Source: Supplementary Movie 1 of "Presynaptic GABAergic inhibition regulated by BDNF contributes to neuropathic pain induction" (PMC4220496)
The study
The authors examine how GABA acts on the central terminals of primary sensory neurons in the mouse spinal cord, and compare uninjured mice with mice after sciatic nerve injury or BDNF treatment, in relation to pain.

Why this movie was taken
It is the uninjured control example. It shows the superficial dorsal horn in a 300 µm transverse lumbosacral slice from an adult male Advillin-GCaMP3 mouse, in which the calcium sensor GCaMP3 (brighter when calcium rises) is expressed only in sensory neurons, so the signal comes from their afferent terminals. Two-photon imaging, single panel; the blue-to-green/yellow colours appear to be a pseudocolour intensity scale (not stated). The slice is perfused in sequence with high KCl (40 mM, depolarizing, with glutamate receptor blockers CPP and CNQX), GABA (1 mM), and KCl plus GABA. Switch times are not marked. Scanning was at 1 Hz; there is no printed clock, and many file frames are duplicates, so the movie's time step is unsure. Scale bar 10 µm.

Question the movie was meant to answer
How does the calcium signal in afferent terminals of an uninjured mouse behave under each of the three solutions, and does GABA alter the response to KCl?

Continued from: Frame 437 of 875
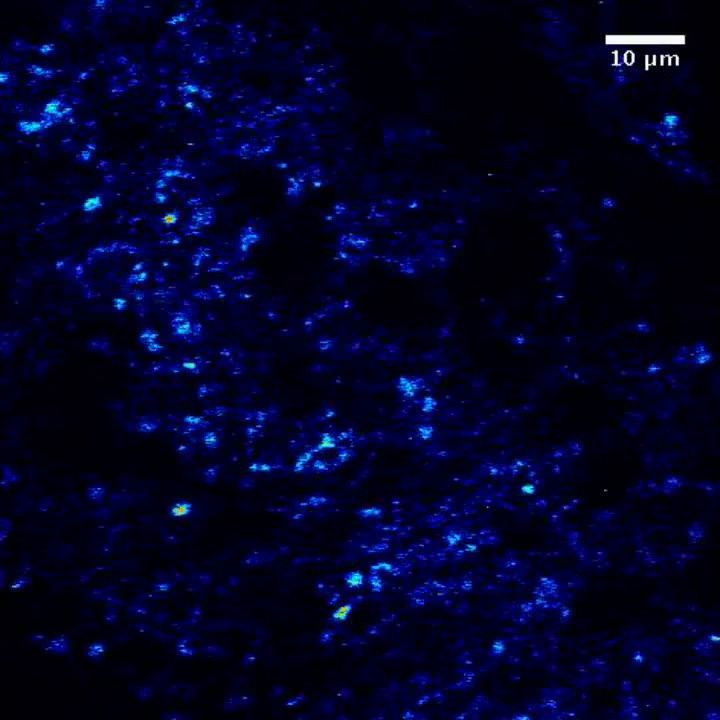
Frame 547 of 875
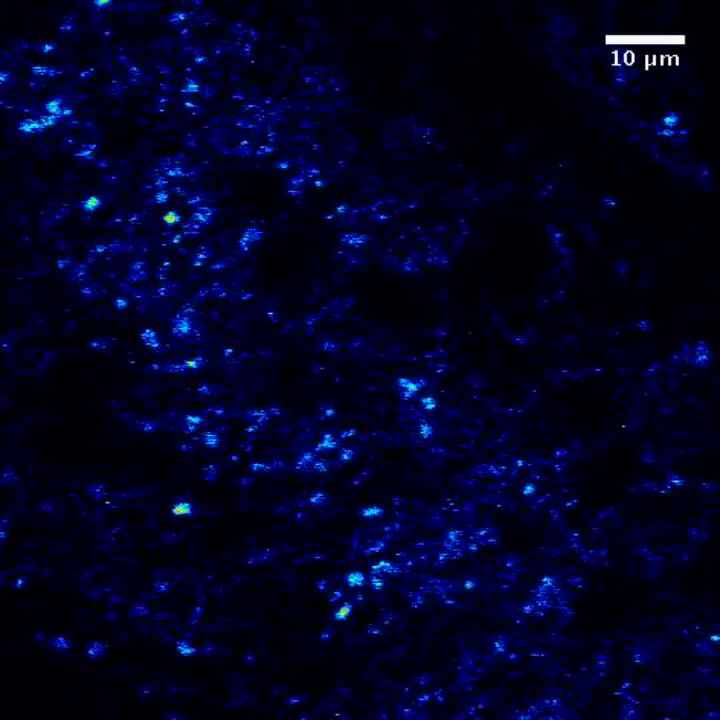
The afferent terminals drift back to their resting calcium after the GABA application. The small rise shared by the dense fields fades slowly, much more slowly than the KCl response cleared. That could reflect GABA leaving the slice slowly, or a gradual change of focal plane. There is no delayed population rise, the steadily bright boutons largely hold their level, and no solution label is visible yet, so the terminals return to a usable baseline before the KCl plus GABA test.

One bouton cluster about 13 µm from the steadily bright upper bouton behaves differently. It brightens and broadens early, holds for a while, then fades to about its starting level while its neighbours stay in place. That probably reflects a slow local calcium transient, from spontaneous firing, store release or residual GABA, though a small focal change could contribute.

The oblique bouton row that brightened around GABA loses its brightest spot early and ends dimmer, and the small bouton beside the central dark gap is soon back at its starting level. These reversals fit GABA washing away as well as a return to the earlier focal plane, so they remain weak evidence for GABA-evoked calcium entry.

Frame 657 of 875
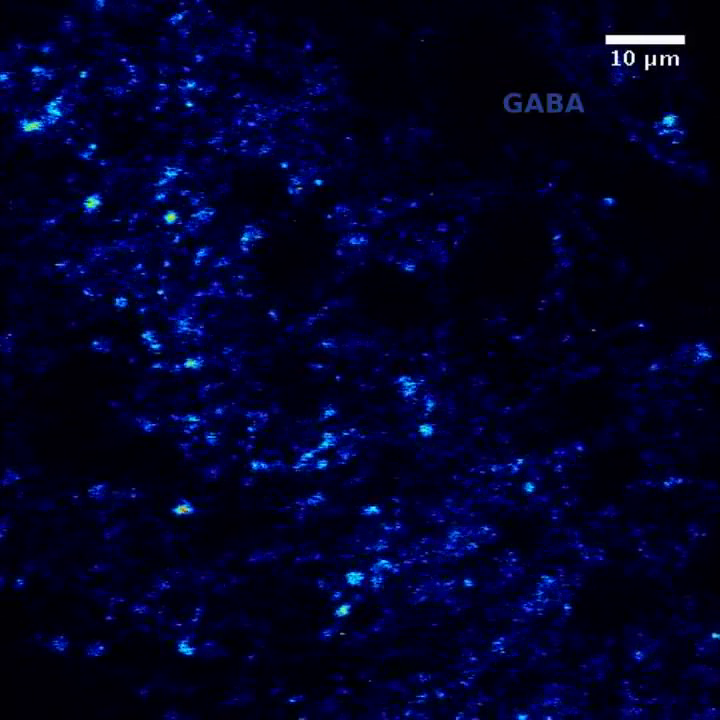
The afferent terminals stay close to resting calcium as GABA is labelled a second time, late in this interval, with no KCl label yet. This may be a pre-exposure meant to let GABA engage its receptors before KCl is added. After a flat baseline, the dense fields edge up by only about 4–6% once the label appears. That is in the same direction as during the first GABA exposure but hardly more than the baseline wanders, so GABA again opens few calcium channels.

The oblique central row begins to brighten again from about the start of the label, by roughly a tenth so far. A second rise timed to GABA makes it somewhat more likely that this afferent is depolarized enough for some calcium to enter. The small bouton beside the central dark gap, which had tripled around the first GABA exposure, does not repeat its rise yet, so not every earlier change was a reliable GABA response.

One end of an elongated bouton cluster near the edge of the upper dense field brightens just after the label returns, while a neighbouring spot dims, which a focal shift could explain. Whether GABA inhibits the terminals remains untested.

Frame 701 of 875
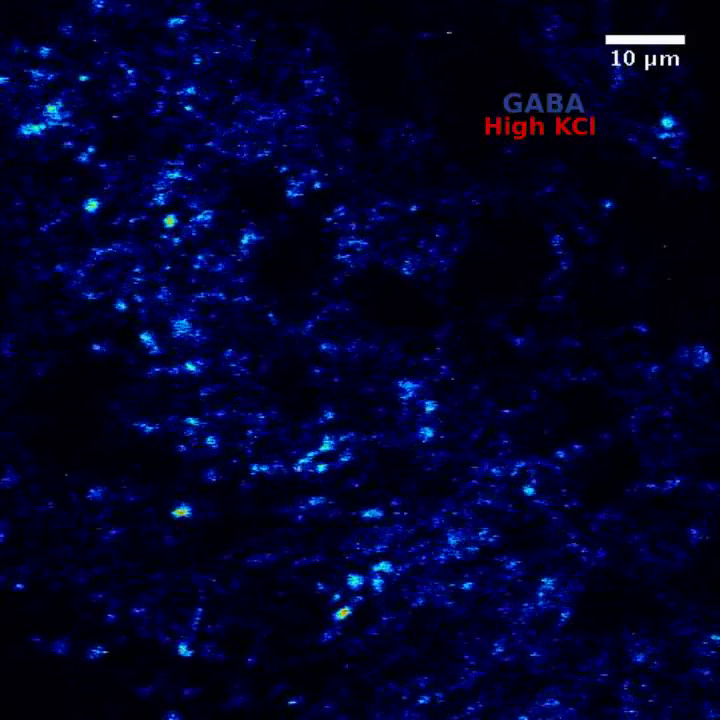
The afferent terminals are now labelled as receiving KCl together with GABA, and their calcium rises, but slowly and little. The dense fields climb together to about 11–16% above their baseline, part of which was gained under GABA before KCl was added. At the same delay after the KCl label appeared, KCl alone had raised the population about twice as far above rest and had already driven one cluster close to the top of the display. The strongest KCl responder, near the steadily bright upper bouton, stays dim.

This is what intact presynaptic inhibition would produce. GABA-A receptors probably shunt the membrane and inactivate sodium and calcium channels, while GABA-B receptors may suppress calcium channels directly, so less calcium enters during depolarization. Potassium may still be arriving, however, and a weaker second response to KCl itself cannot be excluded.

A bright bouton in the lower central field gains signal most clearly, and it also rose under KCl alone, so calcium entry is probably escaping inhibition there. The oblique central row keeps brightening. The persistence of most boutons argues against gross loss of focus as the reason for the small response.

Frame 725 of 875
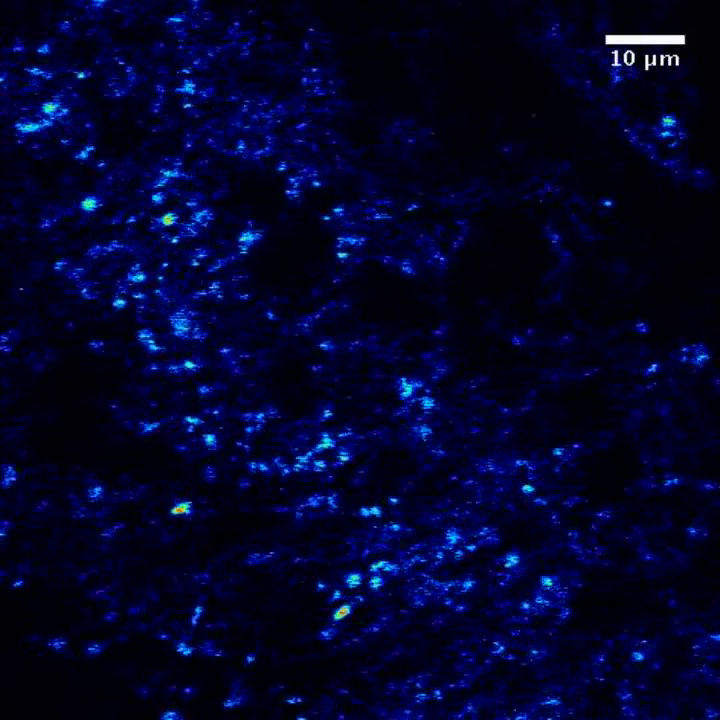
The afferent terminals continue a modest shared calcium rise to the end of the labelled KCl plus GABA exposure; the label is gone by the last scan. The dense fields reach about 17–26% above their baseline and are still climbing. After an equally long exposure to KCl alone they had gained about 75–140%, and several clusters had reached the top of the display. GABA therefore goes with a much smaller response, not an absent one, and slow potassium arrival is a weaker explanation because the exposures last equally long. Presynaptic inhibition limiting calcium-channel opening fits better, though the movie cannot separate GABA-A shunting and channel inactivation from GABA-B suppression, nor exclude a weaker second response to KCl.

Calcium entry shows most clearly in a few terminals. A small bouton beside the central dark gap has brightened, as it did around the first GABA exposure. The bright lower central bouton and a bouton in the lower dense field gain more, and both also rose under KCl alone, so they probably escape part of the inhibition. The strongest KCl responder rises only slightly.

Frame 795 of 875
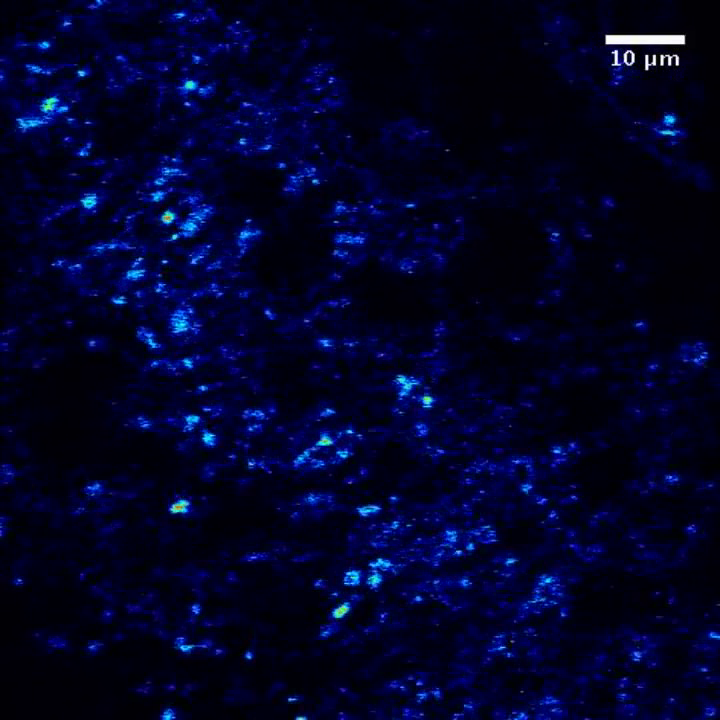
The afferent terminals reach the peak of their small KCl plus GABA response just after the label has gone, then start to recover. The dense fields top out at about 20–30% above baseline and then fall together to roughly 10%. After KCl alone the population also peaked a few scans after the label ended, so the timing matches while the size is only about a third. The shared timing suggests that potassium reached the terminals in much the same way, and that less calcium entered per depolarization. Suppression of calcium-channel opening by GABA remains the better explanation, though a weaker second response to KCl is possible without a later KCl-alone test.

During this washout the terminal that had responded most strongly to KCl alone, about 3–4 µm from the steadily bright bouton, flashes. It jumps from dim to bright in one step, halves within two scans, and is still slightly raised at the end, while its neighbours do not join. This afferent may have fired or released stored calcium, perhaps as inhibition wore off. The bright lower central bouton loses much of its gain, which fits clearance of calcium that had entered despite GABA.

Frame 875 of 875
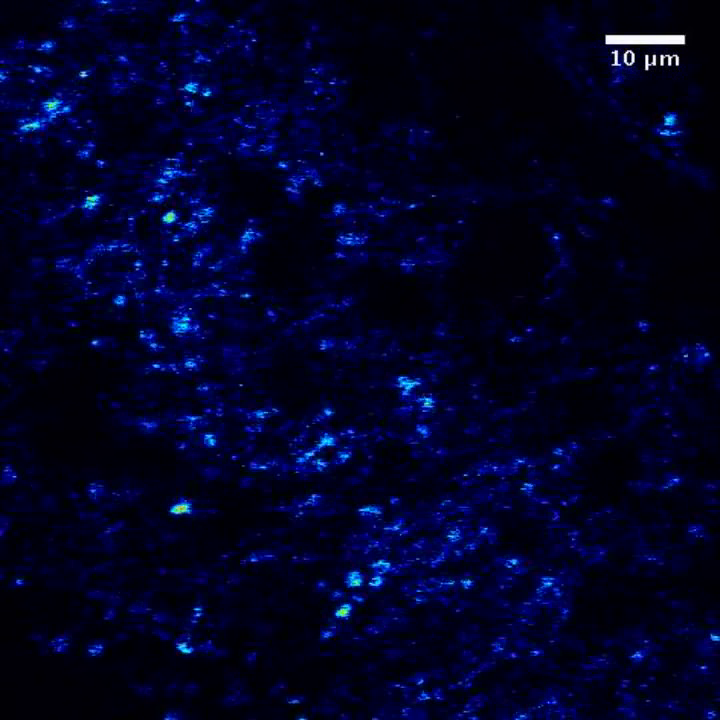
The afferent terminals end the movie back near resting calcium. The last of the small KCl plus GABA response fades from the dense fields, as expected while pumps and exchangers clear what little calcium had entered, and no further rise follows. The terminal that flashed during washout also sinks back to its dim level. The steadily bright boutons persist, so loss of focus does not explain the fall. The small bouton below and beside the central dark gap declines only slowly and stays above its earlier baseline, which slow clearance or a slight focal change could explain.

Over the whole movie, KCl alone raised calcium across most of the terminal population, with very large, staggered rises in a subset. GABA alone went with at most a rise of about 10%, and KCl with GABA drove a shared rise about a third as large as KCl alone. Intact presynaptic inhibition of calcium entry explains this well, through GABA-A shunting and channel inactivation, GABA-B suppression, or both. The movie ends without a final KCl-alone test, so run-down or lingering inactivation after the first KCl exposure remains possible.

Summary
Central terminals of sensory neurons pass signals to the dorsal horn when depolarization opens their calcium channels and the calcium that enters triggers glutamate release. GABA normally restrains that entry. GCaMP3 reports the calcium, not the voltage or the release. Times are file frames, because the true time step is unsure, and sizes are approximate because they are read from a pseudocolour scale.

At the start the terminals were near rest, apart from one local transient (frames 3–61). Under labelled high KCl (61–119), clusters were recruited one by one, some abruptly and others gradually, while the dense fields of dim terminals rose together to about 1.8–2.5 times rest. The population peaked just after the label ended (about 125). Recovery was staggered, with the strongest responder clearing last (151–169), and a stable baseline followed (by about 250). Around labelled GABA (363–405) the dense fields rose only about 10% and slowly returned; a second GABA exposure (from 633) added about 5%. KCl with GABA (663–721) produced a shared rise of about 20–30% in the dense fields, peaking just after the label (about 733) and fading by frame 875.

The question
The movie answers this in large part. KCl alone raised calcium across most terminals, and very strongly in a subset (61–125). GABA alone caused at most a small rise (363–405), which began slightly before the label and so may be partly focal. With GABA present, the same length of KCl exposure raised the population only about 30% as much, with similar timing (663–733). GABA therefore appears to suppress KCl-evoked calcium entry strongly but not completely, as intact presynaptic inhibition would. KCl alone was not repeated afterwards, so run-down or lingering channel inactivation remains possible. The companion movies weaken that alternative: with the same sequence, the KCl plus GABA response was about 90% of the first after nerve injury and about 70% after BDNF, so terminals can respond well a second time. Those are single slices under other conditions, so they do not prove the point, and no movie here shows which GABA receptor acts.

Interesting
1. KCl recruited neighbouring boutons unequally and at different times (97–119). Afferent classes may differ in calcium channels or excitability, or potassium may arrive unevenly. I am confident of the unevenness, not its cause. Repeating KCl with a co-perfused dye and subtype markers would separate these.

2. The strongest responder stayed bright until well after the KCl label had gone, then fell sharply while a bouton about 3–4 µm away barely changed (151–169). It barely rose during KCl with GABA, yet flashed once during washout (777). Slow mitochondrial calcium release or late channel closure could explain the delay, but so could sensor or display saturation; the flash could be a spike as inhibition wore off, or store release. I am confident of both events and unsure of the mechanisms. A lower-affinity sensor, blocking mitochondrial sodium–calcium exchange, and tetrodotoxin would test them.

3. An oblique row of boutons brightened by about a third around the first GABA exposure (355–411), faded, and began to rise again with the second (from 633). This may be an afferent that GABA depolarizes enough to let calcium in, but the first rise began before the label and a focal shift could contribute; confidence is low to moderate. Repeated GABA pulses with a structural marker and a GABA-A blocker would decide.

